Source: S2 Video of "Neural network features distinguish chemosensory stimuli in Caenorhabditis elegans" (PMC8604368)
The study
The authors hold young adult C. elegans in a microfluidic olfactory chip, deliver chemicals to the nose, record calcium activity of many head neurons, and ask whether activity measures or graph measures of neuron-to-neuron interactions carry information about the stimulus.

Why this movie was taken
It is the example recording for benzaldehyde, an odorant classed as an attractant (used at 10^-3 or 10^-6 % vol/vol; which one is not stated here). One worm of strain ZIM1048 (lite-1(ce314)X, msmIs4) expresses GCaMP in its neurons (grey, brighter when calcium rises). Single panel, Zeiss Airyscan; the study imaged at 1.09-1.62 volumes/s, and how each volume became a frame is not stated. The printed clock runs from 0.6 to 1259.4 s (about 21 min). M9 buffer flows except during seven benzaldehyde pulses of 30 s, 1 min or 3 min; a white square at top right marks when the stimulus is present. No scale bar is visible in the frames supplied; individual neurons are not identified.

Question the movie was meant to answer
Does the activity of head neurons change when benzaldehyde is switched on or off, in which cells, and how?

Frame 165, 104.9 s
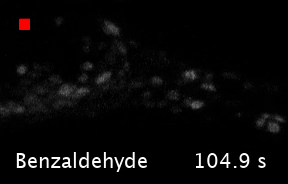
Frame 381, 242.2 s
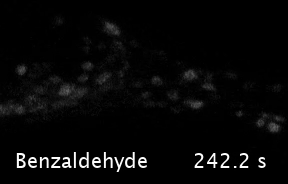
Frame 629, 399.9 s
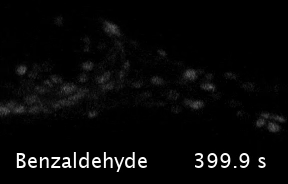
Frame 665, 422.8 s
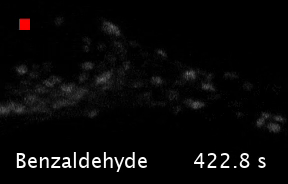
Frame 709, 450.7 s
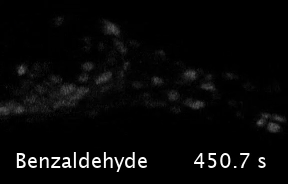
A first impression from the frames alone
A network event occurs only in odour, and its delay seems to depend on the preceding buffer gap. Seen: the late neuron fires in pulses 1, 3, 4, 6 and 7 (peaks near 120, 507, 570, 811 and 977 s) and never in buffer. Approximate delays from onset are 45, 15, 20, 26 and 66 s. The short delays follow 30 s gaps, the intermediate and long ones follow gaps near 60 s, and no event occurs in pulse 5 (1 min, after about 90 s of buffer) or pulse 2 (30 s, after about 180 s). In pulses 3 and 4 the event is cut off soon after odour removal, whereas in longer pulses it ends by itself. Inference: odour permits an internally timed event, and recent odour may prime it. The event was earlier when the scattered ON cell was less recovered, so priming and ON-cell adaptation might share a cause. The gap, pulse order and pulse length are confounded, and the first pulse had no predecessor.

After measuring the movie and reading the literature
Delayed worm-brain event appears only during odour
In one worm, a neuron switches on once, 15 to 66 seconds into five of seven odour pulses and never starts in plain buffer; the claimed dependence of the delay on the preceding rest period cannot be separated from how long each pulse lasted.

The late neuron is real. In one worm it fires in five of seven benzaldehyde pulses, about 46, 15, 20, 25 and 66 s after onset, with peaks 10 to 33 noise units high, and never starts in buffer. The image is steady and a second detector finds the same events. Sliding the event times against the stimulus puts all five in odour in 1.8% of shifts. That is suggestive only: the cell was picked because it looked odour-only, and a few cells in the NaCl worm also have all three or four onsets inside pulses.

Details change. The small partner joins three of five events. The brightest crowded cell is convincing in three. Events in short pulses are not shortened by odour removal: they last 15 s, like the one in the last 3 min pulse.

Dependence on the preceding gap is not established. Pulses after short gaps were themselves about 30 s long, so only short delays could appear. Delay tracks pulse length (0.87) at least as well as gap (0.7), although a worm cannot know pulse length in advance, and a simulation without any gap effect often gives the same order.

I prefer a brain-state account, at about even odds. Some cells are active mainly in buffer and quieter in odour. One of them is near its floor before all five events, and in pulse 2, without an event, it starts high and falls too late. Given this quiet state, finding every event in odour is unsurprising under strict thresholds (p 0.3 to 0.4) but borderline under looser ones. Against it, the fall comes 13 to 20 s after onset in six of seven pulses, including one without an event, and its timing predicts delay poorly (0.36). Quiet is at most permissive. Cause and cell names are untested.

In two of five events, pulses 1 and 7, the sustained ON response dips and recovers while odour continues. In pulse 6 it does not recover, and event-free pulses fall equally early on, so the other three events say nothing about a dip.

Other worms show multi-cell events that also start in or span buffer. No second benzaldehyde worm or buffer-switch movie is supplied.

The source paper mentions command-type cells and pools activity over pulses. Its S7 benzaldehyde panel, which should contain this trace, could not be displayed after six tries (last). The nearest paper I opened reports late, opposed AVA and RME responses to bacteria; others report AVA transitions weakly tied to odour and command-state feedback on AIY. What remains new is the event timing in one unnamed cell of one worm.

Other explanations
1. Recent odour primes the event (reader). For: rho 0.7 to 0.8, and the two longest gaps have no event. Against: short-gap pulses were the short pulses; P2 watched only 30 s, so could not show a 46 or 66 s delay; near-equal gaps (61, 58.5 s) gave 25 and 66 s; no-gap simulation gives the ordering 32 to 58% of the time. About 10%. Not excluded.

2. Spontaneous event that fell in odour by chance. For: multi-cell events run freely in other worms; a few NaCl ROIs also have all 3 or 4 onsets in pulses; p about 0.3 given low state at strict thresholds. Against: circular-shift p=0.018, five separate pulses; the cell was picked because it looked odour-only. About 22%.

3. Slow odour response with its own variable latency, not needing a state change. For: odour-only, at most once per pulse; state timing predicts delay poorly (rho 0.36). Against: absent in P5, four-fold delay range, opposing cells also change. About 17%.

4. Artefact. Against: shifts at most 0.1 px, local signal up to 33 sd, flat control cell. About 1% for the late neuron; bleed plausible for the brightest crowded cell.

5. Shared cause with ON-cell adaptation (part of the reader's idea). ON peaks P1 to P7: 77, 91, 52, 56, 71, 57, 59. The pulses without events have 91 and 71, but P1 (77) has an event and P7 (59) the longest delay: inconsistent.

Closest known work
PMC13661047 (opened, passages read), nearest: builds on the source study with the same kind of chip, bacterial stimuli, NeuroPAL names. AVA and RME clusters respond to stimulus fluctuations several tens of seconds earlier, AVA activated and RME suppressed, with the longest latencies. Same: late, opposed groups. Differs: bacteria, fitted filters, seven animals. Left as new: only the odour-only, at most once-per-pulse, widely variable timing in one unnamed cell of one benzaldehyde worm.

PMC13690342 (opened, passages read): 1-octanol 30 s on, 30 s off; spontaneous AVA transitions opposite to AVB and AIY, with no obvious odour relation and entrainment that can stay below threshold. Same: command transitions that odour may bias. Differs: odour, named cells, many worms.

PMC8139836 (opened, passages read): AIY falls when AVA is active, also in immobilised worms, through RIM. Same: a stimulus-responsive cell dips with the command state, as in 2 of 5 events here. Differs: temperature; identity unproved here.

PMC6894930 (not opened; abstract opening only): reliability of an AIA odour response depends on combined sensory input.

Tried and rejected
Gap priming: confounded with pulse length and right truncation. Truncation by odour removal: widths equal. Fixed three-cell group: partner silent in 2 of 5 events. ON-cell recovery as predictor: inconsistent. Opposing-cell fall as a timer: rho 0.36, and it also falls in P5 without an event. ON-cell dip as a general feature: separable from adaptation in 2 of 5 events only. Cell specificity of the dip: in P1 the elongated site is also negative (0 of 48 shifts as negative), so P1 involves more cells. Motion, repeats, saturation: excluded. The Gordus 2015 odour-variability paper did not come up in search; known here only as cited by others.

